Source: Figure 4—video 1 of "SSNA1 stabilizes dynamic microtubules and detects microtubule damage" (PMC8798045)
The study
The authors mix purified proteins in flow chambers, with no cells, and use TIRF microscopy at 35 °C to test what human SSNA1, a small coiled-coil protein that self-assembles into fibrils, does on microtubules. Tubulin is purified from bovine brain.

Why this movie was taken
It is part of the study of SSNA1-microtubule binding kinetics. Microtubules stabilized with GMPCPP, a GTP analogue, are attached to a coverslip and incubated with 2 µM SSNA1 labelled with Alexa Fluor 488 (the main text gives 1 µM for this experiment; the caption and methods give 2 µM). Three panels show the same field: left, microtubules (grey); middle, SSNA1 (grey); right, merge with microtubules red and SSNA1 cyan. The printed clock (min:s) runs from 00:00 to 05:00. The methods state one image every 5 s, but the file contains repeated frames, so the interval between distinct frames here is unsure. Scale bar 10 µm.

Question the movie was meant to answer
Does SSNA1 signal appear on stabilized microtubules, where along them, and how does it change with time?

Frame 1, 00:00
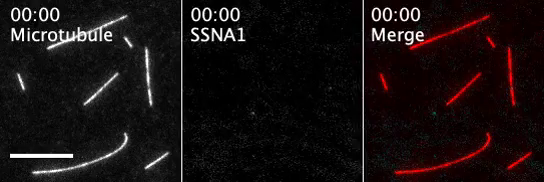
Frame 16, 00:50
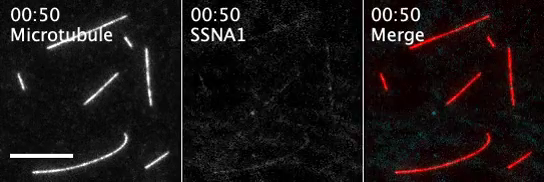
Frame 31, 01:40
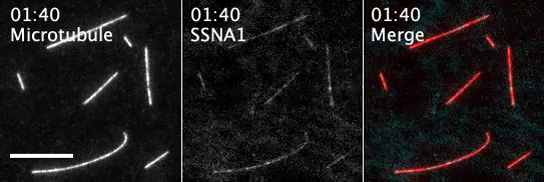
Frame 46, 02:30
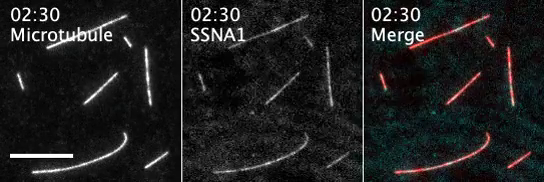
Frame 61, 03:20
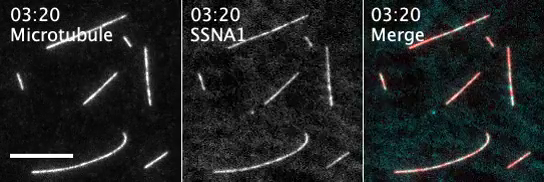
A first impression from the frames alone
Loading starts slowly, speeds up and flattens almost together on filaments of very different length. Seen: SSNA1 is nearly absent at 00:00, rises weakly in the first minute, gains fastest at about 01:40-03:20 and is almost flat after 04:10. The notes place half-loading of the filaments at about 02:05-02:20. No front enters from the ends, although lengths differ several-fold. Established: one-step binding from a constant pool is fastest at the start. Inference: either SSNA1 helps neighbours bind over unresolved distances, or a slow step shared by the chamber, such as arrival or assembly in solution, sets the clock. The close timing suits a shared clock particularly well, but locally cooperative binding with many starting points would also be synchronous.

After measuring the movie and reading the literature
SSNA1 coats microtubules slowly, faster, then saturates
On seven of seven fixed microtubules in one movie, a fibril-forming protein attached slowly at first, then faster, then levelled off; a background that rose over the same minutes explains most of the slow start, so the movie does not show that bound protein helps more to bind.

What cannot be tested comes first. Whether bound SSNA1 helps more SSNA1 to bind needs a concentration series, a fast-binding control in the same flow, or an assembly-deficient mutant. None is in these files.

SSNA1 is a small coiled-coil protein that forms fibrils. In this one movie it coats seven stabilized microtubules. The slow start is present on 7 of 7: the first 50 s load at 0.13-0.26 of plateau per 100 s, against a maximum of 0.51-0.69, and loading is almost flat at the end (0.05 pooled). No front enters from the ends. More than half of the SSNA1-panel pixels are black-clipped at time zero, but correcting for that leaves the pooled curve almost unchanged.

The filaments reach half-load within 123-150 s, yet they are not truly synchronous. Of 19 stretches of about 2 µm, 14 differ from the mean by more than twice their error, and the differences repeat between odd and even images (r 0.84). A single chamber clock acting on identical sites therefore fails. Sites of different affinity, such as the lattice defects shown in Figure 5 and its supplement, could give the spread without cooperativity.

The background is the main problem for the first reader's neighbour-help idea. It rises over the same minutes without a lag. One-step binding from a constant supply fails on every filament (rms 0.127-0.161). One-step binding driven by the rising local background (0.031-0.068) does nearly as well as cooperative binding (0.024-0.063), with fewer parameters. Whether that background is free protein or protein on the glass is unknown. Early-rich sites do not accelerate on any of four filaments, and 0 of 3 other movies repeat the pattern clearly.

The nearest known work is the source paper. It reports loading on all lattices until about 5 min and concludes cooperativity from single-molecule dwell times and association rates. It calls the rise linear, and none of its four plotted repeats shows a comparable lag by eye. Methods state a mask but no subtraction of local background. A fitted mix of this movie's net and background curves resembles Repeat 4, but widening the mask did not fully reproduce that, so it stays a suggestion.

Verdict: the slow-then-fast net signal is real in this movie. Cooperativity (about 40%) and rising supply (about 35%) are not separated. What is left as new is small: a lag in the background-subtracted signal where the paper says linear. Re-plotting the deposited intensities with local background subtracted would settle that part.

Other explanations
1) Rising supply or slow assembly in solution with one-step binding at sites of differing affinity: about 35%. For: local background alone as the driver gives nearly the cooperative fit on 7 of 7 filaments; pooled 0.047, or 0.027 with a free exponent. Natural lattice defects that attract SSNA1 (Figure 5 and its supplement 1) could give the timing differences. Against: the background may be protein stuck to glass rather than free protein; its texture is partly static (r 0.41-0.57), but fixed fringes would do the same. In Video 3 tubulin background jumps within about 20 s of exchange while SSNA1 background climbs for minutes, so exchange itself was not slow there. A pure chamber clock with identical sites is excluded by the segment spread.

2) Display artefact (clipping or unseen nonlinear scaling) as main cause: about 15%. For: black clipping and near-linear plotted curves. Against: correction and simulation; no obvious gamma in noise variance, a weak test in compressed video.

3) Focus recovery or unidentified: about 10%; microtubule channel up only about 10%.

4) One-step binding from a constant pool: rejected for this net signal, 7 of 7 filaments.

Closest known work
PMC8798045 (opened; source, nearest): same loading, saturation, shared timing and cooperativity; it calls the rise linear. Left as new: only a slow start in the background-subtracted signal and a spread of local half-times, in one movie. PMC12350680 (opened in passages): C. elegans SSNA-1 truncations reduce microtubule binding, self-assembly junction; no loading time course found with the words searched. PMC9122500 (opened in passages): doublecortin binds cooperatively, Hill coefficient approaching 3 from earlier work; not loading lag. PMC13619133 (opened in passages): tau is cooperative on taxol but not significantly on GMPCPP microtubules. PMC11722292 (not opened; abstract only).

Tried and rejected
Repeated frames as cause: distinct images are evenly spaced. Clipping alone with exponential binding: rejected. Entry from ends: not seen. Segment spread as noise, brightness or clipping: odd/even r 0.84, no relation to plateau or background, simulated shift about 6 s. Self-reinforcing bright spots: no support, 0 of 4 filaments. Cooperative binding clearly beating background-driven binding: appeared so in pooled fits but the per-filament margin is small, so the probability was lowered from 55% to 40%. A surface spot as brightness standard: failed. Free-plateau fits were degenerate. Concentration (1 or 2 µM): not settled.

